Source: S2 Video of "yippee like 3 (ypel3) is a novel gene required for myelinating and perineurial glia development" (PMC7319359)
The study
A child with reduced brain myelin and enlarged peripheral nerves carries a de novo frameshift variant in YPEL3. The authors made zebrafish with similar CRISPR frameshift alleles and examined motoneurons and glia in them.

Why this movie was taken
To follow glia live in a maternal-zygotic (mz) ypel3 mutant larva, which lacks both maternal and zygotic gene function; S1 Video is the wild-type counterpart. Single panel, lateral view of the spinal cord around somites 8-10. Green is nkx2.2a:mGFP, marking the ventral p3 domain of the spinal cord and perineurial glia. Red is sox10:mRFP, marking oligodendrocyte-lineage cells and Schwann cells. Cells with both markers dorsal to the p3 domain are counted as myelinating oligodendrocytes or their precursors (OPCs). Each frame projects a 50 µm deep spinning-disk stack, taken every 25 min; the printed clock runs from 50:00 to 62:05 hours postfertilization. Scale bar 20 µm according to the caption.

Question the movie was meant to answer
In the mutant, where and when do double-labelled cells appear, how do they move and change shape, and what do green cells do at the ventral edge of the spinal cord?

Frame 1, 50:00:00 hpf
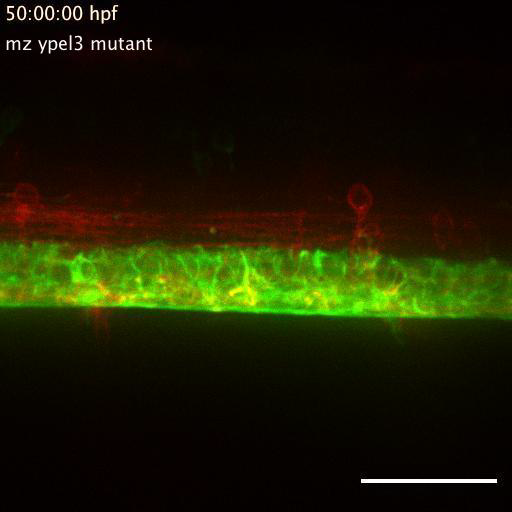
The ventral spinal cord at this stage is a source of glia. Progenitors of the p3 domain and adjoining pMN domain give rise to oligodendrocyte precursors (OPCs), which in other work migrate dorsally soon after 48 hpf, mainly from about 55 hpf (PMC8473979), extend and retract processes, and later wrap axons. Other nkx2.2a-expressing cells leave ventrally at motor exit points at about 50 hpf (PMC7886336) and become perineurial glia, which ensheath motor nerves alongside sox10-positive Schwann cells. The movie asks whether these steps proceed without maternal or zygotic Ypel3.

At 50 hpf the p3 domain is intact: mGFP outlines packed, dorsoventrally elongated cells above a continuous, bright ventral edge. Dorsal to it, no clear double-labelled cell body is present, only a small double-positive speck, whereas the wild-type larva of S1 Video already has at least four dorsal double-labelled cells at this clock time. Several branched profiles inside the domain carry both markers and are probably OPCs that have not yet left, although the deep projection could overlay separate cells. The round mRFP-only cell with a ventral process, and the longitudinal mRFP fibres, are probably neurons and axons. Faint processes cross the ventral edge at two places, one mainly mRFP-positive and one with mGFP, suggesting motor exit points. In the wild type, mGFP-positive cell bodies already sit outside the cord on both roots, so this larva starts behind on both glial routes.

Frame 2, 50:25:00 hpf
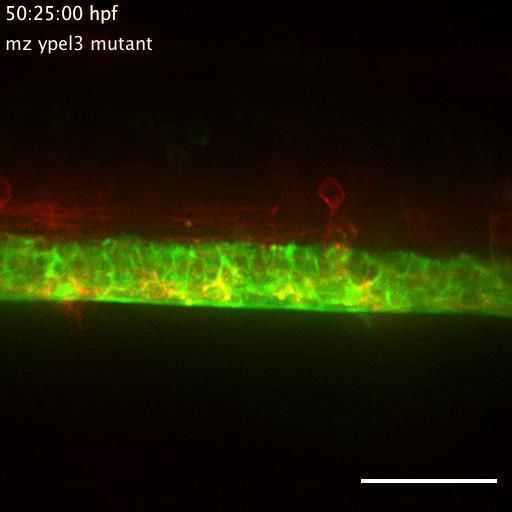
No OPC has left the p3 domain in these 25 minutes, so the mutant cord still looks to be in the phase before dorsal migration. The neuron-like cell, the double-positive speck, the branched cells and both ventral exit points all shifted together toward the same end of the field, so this is whole-larva movement, not glial migration.

Within the domain, the prominent double-labelled cell keeps its dorsal process, while its base now outlines a rounder profile close to the ventral edge. This probably reflects modest remodelling of processes around a stationary soma, though a change in focal depth could contribute. Beneath the neuron-like cell, a small sox10:mRFP-rich spot is more distinct at the dorsal border, beside faint mixed-label profiles. It could be the tip of an OPC probing outward, or overlapping neurites, and no cell body has crossed there.

The ventral mGFP edge remains continuous, and the two fine projections across it have not clearly lengthened, so no perineurial glial exit is visible yet.

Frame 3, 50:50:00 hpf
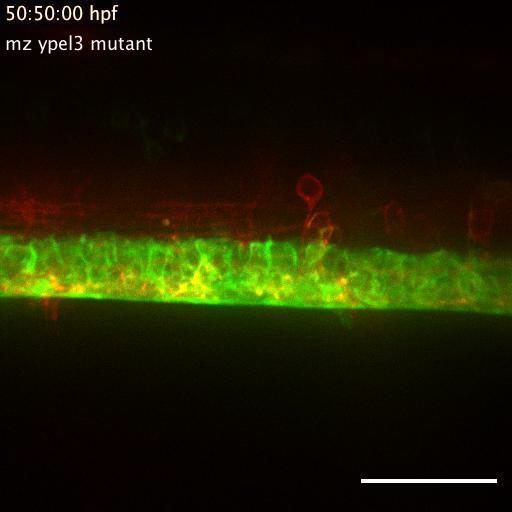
An OPC has probably begun to leave the p3 domain beneath the neuron-like cell. Where there was only an mRFP-rich spot with faint mixed profiles, a looped, double-labelled membrane now rises above the dorsal border and joins an obliquely elongated mGFP-positive profile within the domain. This favours the earlier idea of an OPC probing outward, and suggests that dorsal emergence can start without Ypel3. The loop could be a soma squeezing out or a broad leading process; part of its mRFP outline may belong to the neuron's descending neurite, and a focus change may have sharpened it.

The prominent branched double-labelled cell stays in place with its dorsal process, but its rounded base is now a compact, bright mass, consistent with remodelling or overlap with neighbours.

The whole cord shifted again by a similar amount. Ventrally, the mGFP-positive projection is slightly more distinct but no longer, so perineurial glial exit is still not evident.

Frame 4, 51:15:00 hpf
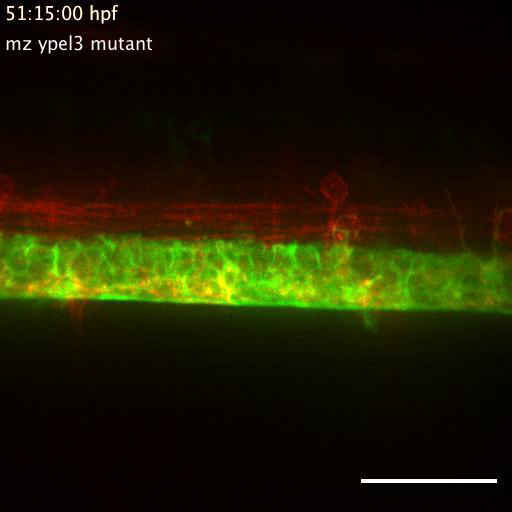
The probable OPC at the dorsal border is remodelling its leading end rather than moving farther. Relative to the neuron-like cell, its double-labelled membrane stays just above the p3 domain, but the tall loop is now a smaller outline with a thin process arching away from the neuron's neurite. That persistence supports real emergence, though no soma has clearly detached.

Farther along the cord, a fine, weakly double-labelled process now rises from the domain, and another runs beside the mRFP-positive cell at the field's edge. These may be additional OPCs probing dorsally, but longitudinal axons also look clearer, so a shift in sampled depth could have revealed existing processes.

Within the domain, the prominent double-labelled cell now shows a hollow, rounded outline on a ventral stalk, and its dorsal process is less distinct, consistent with continued shape change in place.

Ventrally, the mGFP projection is slightly clearer, but no cell body has exited. The whole cord again drifted.

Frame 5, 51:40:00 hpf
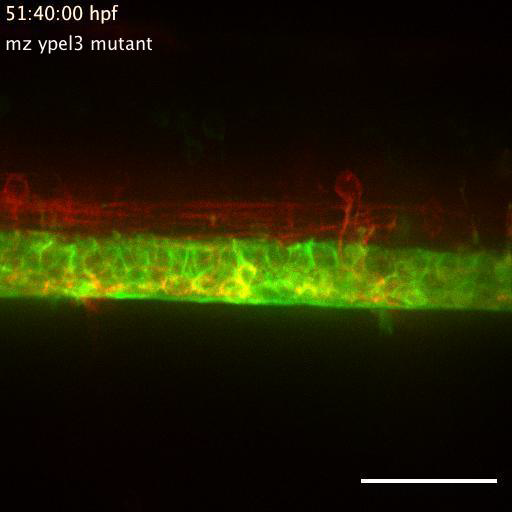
The OPCs at the dorsal border are still probing with processes, and a second one has probably joined beneath the neuron-like cell. The rounded loop there has given way to short, forked, double-labelled processes just above the p3 border, still continuous with the mGFP-positive profile below. This fits extension and retraction by an OPC whose soma has not detached, so the loop was probably a leading process rather than an emerging cell body. Beside it, the process running from the neuron-like cell into the domain now carries mGFP along its middle stretch, although the soma above has none and the same line was mRFP-only 25 minutes earlier. An OPC leading process is therefore probably climbing along the neuron's neurite, which is a ready-made dorsal track.

The prominent double-labelled cell inside the domain keeps its hollow outline and ventral attachment. Its dorsal process again reaches the border, so its earlier fading was probably a focal effect rather than retraction. The fine process farther along persists and has a small double-labelled swelling just above the border. The double-positive speck has moved slightly along the axon tract relative to its neighbours, perhaps as a process tip.

Ventrally, the mGFP projection is slightly broader but hardly longer, and no perineurial glial cell has exited.

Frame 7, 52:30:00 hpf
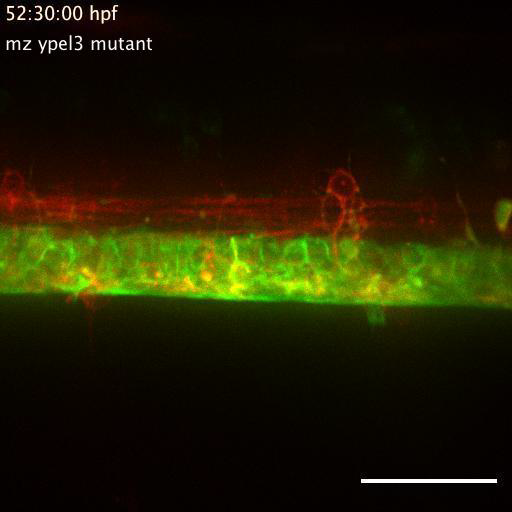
The first OPC soma has left the p3 domain, at the edge of the field. For the previous hour only a thin double-labelled process stood there beside an mRFP-positive cell, with a bright mGFP mass at its foot. Between 51:40 and 52:05 the cord hardly drifted, yet a compact double-labelled soma appeared above the border with a tail still reaching into the domain; by 52:30 the tail is nearly gone. The soma therefore crossed in less than 25 minutes along a process already in place, so this step can occur without Ypel3.

Beneath the neuron-like cell, OPCs have extended dorsally after their stationary phase. The process that follows the neurite is now clearly double-labelled and arches around the axon tract up to the neuron's soma, while beaded, forked processes from the neighbouring mGFP-positive body climb the other side. Both OPC bodies still lie within the domain. The fine process between these sites gains a swelling that rises by 52:05 and a broad base by 52:30, consistent with another emerging OPC.

Within the domain, the prominent cell stays put, its dorsal process straighter. A nearby round, mRFP-rich body has no clear identity.

Ventrally, the mGFP projection has widened slightly without lengthening, and the mRFP-positive root is clearer. Perineurial exit remains unseen.

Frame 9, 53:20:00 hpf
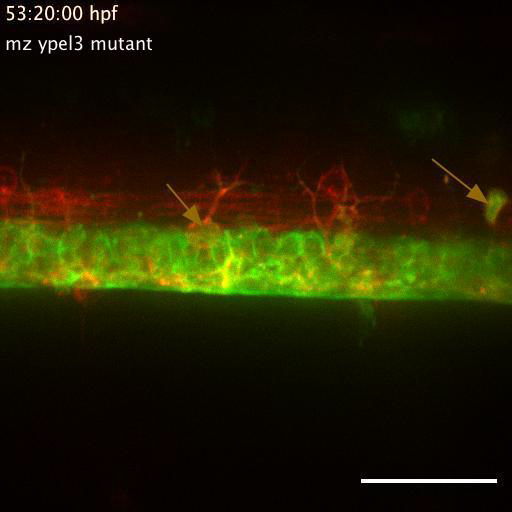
Another OPC is now emerging dorsally without Ypel3, leading process first and cell body following. Beside the prominent stationary cell, mRFP-rich membrane shifted toward the dorsal p3 border by 52:55, while a thin process with a small branched tip crossed the axon tract. By 53:20 that process is thicker and forked, and a rounded, double-labelled soma sits at the border beneath it (one of two cells the authors mark with arrows). The mRFP-rich body I could not identify earlier may have been part of this cell.

The other marked cell stays dorsal to p3, changing shape but barely migrating. Beside the neuron, the arching double-labelled process has swung away from the neuron's soma and opened into a fork. The broad-based fine process farther along disappeared by 52:55; it retracted or left the imaged volume, weakening its reading as an emerging OPC.

Ventrally, the mGFP projection lengthened and narrowed after 52:55, to about twice its earlier length, probably perineurial glial membrane extending along the motor root, though no cell body has exited.

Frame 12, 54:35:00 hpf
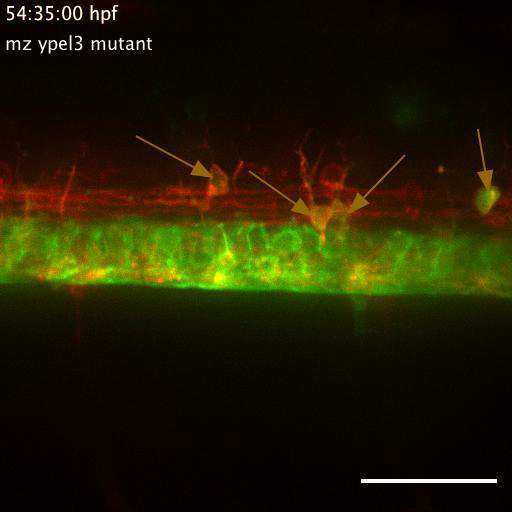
Three more OPC somata have now left the p3 domain along processes they had already extended, so the mutant can complete the soma-moving step of emergence repeatedly. The OPC at the border first reached farther dorsally and curled its branches while its soma stayed put; between 54:10 and 54:35 the soma crossed the axon tract in one quick step, leaving a short ventral tail. Slow probing followed by rapid soma movement suggests that the leading process anchors before actomyosin and microtubule motors pull or push the nucleus forward, though neither is labelled here.

Beneath the neuron, the mGFP-positive body suspected since 50:50 rose past the border by 54:10. By 54:35 a wedge-shaped, double-labelled soma sits beside it, continuous with the long forked process that had climbed along the neurite since 51:40.

The marked cell at the edge has rounded but hardly migrated. Ventrally, the mGFP projection is pulsing rather than steadily growing: it shortened to a broad stub at 54:10, about half its 53:20 length, and by 54:35 is long and narrow again. No perineurial cell body has exited.

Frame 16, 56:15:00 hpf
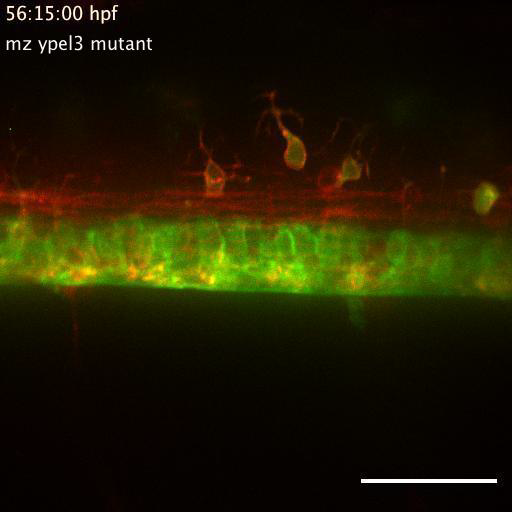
Two of the three newly emerged OPCs now migrate fully clear of the p3 domain, so dorsal migration itself can proceed without Ypel3. The wedge-shaped cell first pulled in its ventral tail and rounded up. Between 55:00 and 55:25 its soma then jumped about two soma diameters, well beyond the axon tract, along its leading process, and it has since held its level while that process bent and sprouted a branched tip. Its neighbour repeated the sequence more gradually, sending a long process past the neuron-like cell before its soma stretched across the tract and shortened on the far side. This resembles saltatory migration, in which the tip probably anchors and cytoskeletal motors then bring up the nucleus.

The neuron-like cell stayed behind with at most a faint ventral neurite, which supports assigning the bright process that had run beside it to an OPC. The third OPC remains at the tract, its ventral tail lost and its branches spreading along the axons. The edge cell barely moves.

Ventrally, the mGFP projection stayed long until 55:25 and then shortened again, with no perineurial cell body exiting.

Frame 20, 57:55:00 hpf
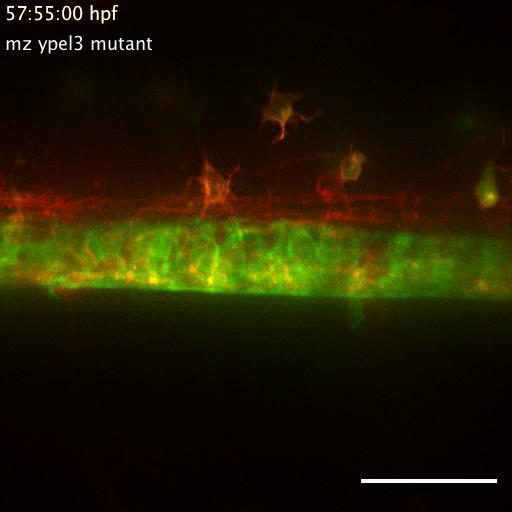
The leading OPC makes another rapid dorsal step and then pauses to explore, so repeated saltatory migration can proceed without Ypel3. Between 56:15 and 56:40 its soma moves up to where its branched tip had been, fitting tip anchorage followed by nuclear translocation. It then holds its level as a broad, multipolar cell. Its ventral processes grow long and thin back toward the axons by 57:30, then shorten and curl, as expected of sampling rather than stable wrapping. A side branch reaches the long dorsal process of its neighbour beside the neuron-like cell around 57:05, and by 57:30 the neighbour has withdrawn that process and rounded up. This could be retraction after touch, though overlap in depth is also possible.

The OPC at the axon tract stays put, replacing one main dorsal process with many short branches. The edge cell keeps its position but becomes pear-shaped with a dorsal process by 57:55, so its immobility was not inactivity. No further OPC emerges.

Ventrally, the established mGFP projection barely changes. At the other root, only a small nub of mGFP-positive membrane shows beside the mRFP-positive root from 57:05, no larger than the one present there at 51:15 to 52:30, so this is not yet sustained outgrowth. No cell body exits.

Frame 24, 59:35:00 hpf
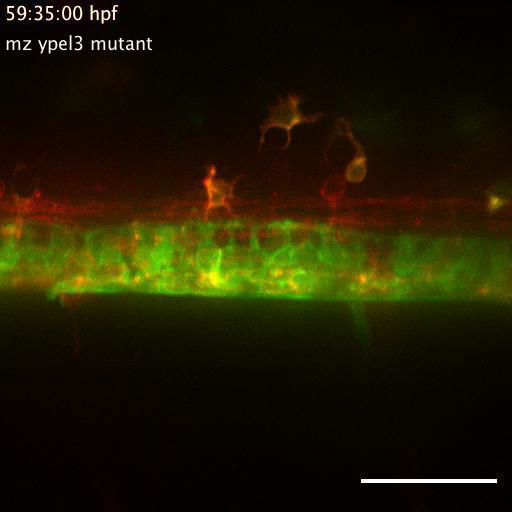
The migrating OPCs have paused and are sampling their surroundings with processes, so Ypel3 loss leaves this extend-and-retract behaviour active. Beside the neuron-like cell, the rounded OPC forms a dorsal bud, then sends out a long, hooked process between 58:45 and 59:35, reaching about the leading OPC's level while its soma stays put. This could prepare another saltatory step or be contact sensing between neighbouring OPCs, but no soma movement has followed yet.

The leading OPC withdraws its ventral processes by 59:10 and grows two curved ones by 59:35. At the axon tract, the other OPC sends out an arching side branch, prominent from 58:20 but lost by 59:35, so it was a transient probe rather than a lasting axonal wrap. The edge cell is now only partly in view.

Ventrally, the established mGFP projection lengthens, mostly after 58:45, probably as perineurial membrane advances along the motor root. No cell body exits with it, and its earlier retractions leave its stability uncertain.

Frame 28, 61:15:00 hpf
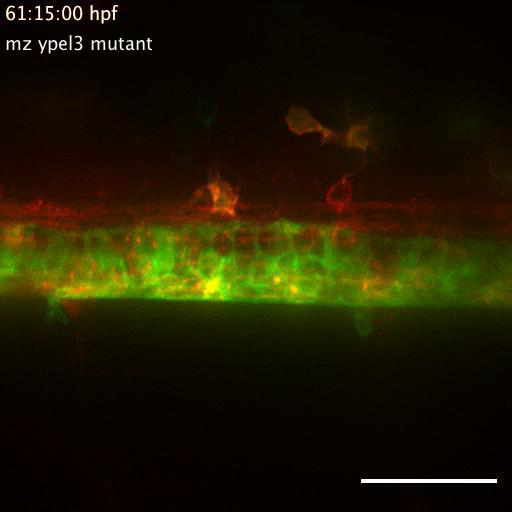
The process sent out beside the neuron-like cell did lead to another saltatory step, so in this mutant OPC a probe can still be converted into soma movement. By 60:00 the cell body has jumped about one soma diameter dorsally into the path of the hooked process, trailing a tapered ventral tail. It then rounds up and stays near the leading OPC's level. By 60:50 it sends a thin, curved process back down to the neuron-like cell, so it keeps sampling behind itself after moving; this has faded by 61:15.

The leading OPC extends a long, arching process at 60:00 but loses it by 60:25. It then reaches toward its neighbour, and by 61:15 it is a smooth teardrop whose single thick process meets the other cell. This is probably contact sensing, which in other work leads migrating OPCs to retract the process and change direction (PMC8766310), but overlap in depth could mimic contact. The OPC at the axon tract regrows its arching side branch without migrating.

Ventrally, the established mGFP projection shortens into a blunt finger after 60:00, while the protrusion at the other root enlarges below the cord, mainly from 60:50. Both are probably perineurial membrane; neither clearly contains an exited soma.

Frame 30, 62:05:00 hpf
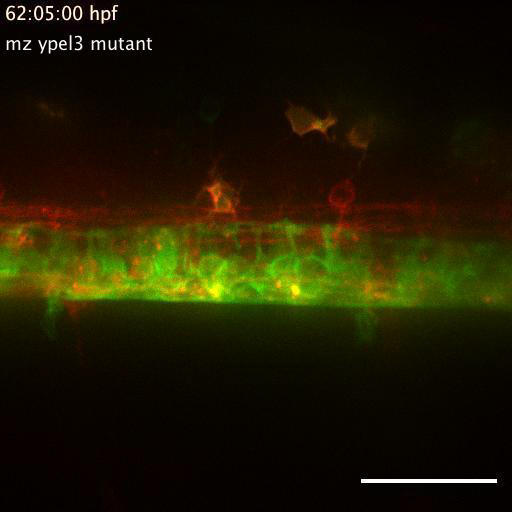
The two dorsal OPCs break their apparent contact, which fits the retract-after-touch response that spaces OPCs in other work (PMC8766310). By 61:40 the leading OPC's process has branched and only a small double-labelled remnant lies between it and its neighbour; by 62:05 it is a short fork and the gap is clear. The somata have not moved apart, so repulsion is only probable. The neighbour's process to the neuron-like cell is bright again at 61:40 and largely withdrawn by 62:05, so it touched, weakened and touched again without becoming stable. The OPC at the axon tract keeps remodelling its branches without migrating or forming a stable wrap. The neuron-like cell shows an mRFP-only ventral neurite and still has no mGFP, so it is distinct from the OPCs that climbed past it.

Ventrally, the mGFP projection at the later root lengthens to about the length of the established one, probably as perineurial membrane along the motor root. At the movie's end, no perineurial soma has clearly exited. In the wild-type larva of S1 Video, mGFP-positive cell bodies sit outside the cord on both roots throughout and dorsal OPCs with longer, more branched processes are present from 50:00. This mutant larva is therefore late in OPC emergence and markedly deficient in perineurial exit, though one larva of each cannot exclude differences in stage.

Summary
The ventral spinal cord produces OPCs that leave the p3 region dorsally, while perineurial glia extend ventrally along motor roots. In this mz ypel3 mutant, double-labelled processes probed the dorsal p3 border from about 50:50. The first soma crossed at the field's edge between 51:40 and 52:05, and three more followed by 54:35, each behind a previously extended process. Two continued dorsally in steps (about 55:25, 56:40 and 60:00), pausing between them to extend and retract branches. This resembles saltatory migration, in which the leading tip probably anchors before motors move the nucleus. The third stayed at the axon tract, remodelling constantly. The two dorsal OPCs apparently touched near 61:15 and separated by 62:05. No stable wrap formed. Ventrally, mGFP-positive projections, probably perineurial membrane, lengthened and shortened repeatedly at one root; at the other only a small nub showed until about 60:50, when it grew out. In wild type (S1 Video), at least four dorsal OPCs and exited mGFP-positive cell bodies on both roots are already present at 50:00.

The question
Largely answered for this larva. Double-labelled cells first appear as processes at the dorsal p3 border (50:50–51:40). Somata follow at 52:05–54:35, and two cells migrate well dorsal by 56:40 and 60:00. They move in jumps behind leading processes, changing from elongated to rounded to branched, while another remains beside the axons at 62:05. Ventrally, mGFP-positive membrane crosses the cord edge at two roots, but no exited soma is resolved. The longer projection starts at about a quarter of the wild-type length and reaches at most about half of it. OPC emergence and migration can therefore occur without Ypel3, but here soma emergence is at least two hours behind the wild-type larva, with simpler cells lacking its long processes along axons, and perineurial exit is the more severely affected step. In other work OPC migration is mainly from about 55 hpf (PMC8473979), so stage differences between single larvae matter. Number and myelination need replicates and later stages.

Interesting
1. Neighbouring OPCs diverge: two migrate onward, while one stays on the axon tract from 54:35 to 62:05. A wild-type OPC also remains at the tract, so this is probably normal rather than caused by the mutation. It may be committing early to myelination or merely held by axonal contact; that is a guess. Follow each cell to 4 days with mbp reporters, and silence nearby axons.

2. Soma jumps follow process extension, as at the field's edge before 52:05 and with the hooked process before 60:00. This suggests tip anchorage and nuclear pulling; in migrating neurons, leading-process extension raises membrane tension, which induces soma translocation (PMC11790904). The order is fairly secure; the mechanism in OPCs is not. Image every 1–2 minutes with nuclear, actin and microtubule reporters, and inhibit myosin II.

3. The established ventral projection pulses: it is long at 53:20, at 55:00–55:25 and at 59:35–60:00, and retracts after each. No soma follows, unlike the OPCs, whose probes often precede soma movement. Perineurial cells may extend membrane but fail to move the body or hold on to the nerve, perhaps relevant to the patient's enlarged nerves. It is probably not OPC sampling, because such processes typically stay in the periphery no longer than 10 minutes (PMC4181976). MEP glia also express nkx2.2a with sox10 (PMC7886336), so the identity needs a specific marker. Confidence is moderate for the pulses and low for the cause. Image single sides in 3D with motor axons and nuclei labelled, in mutants and wild type.

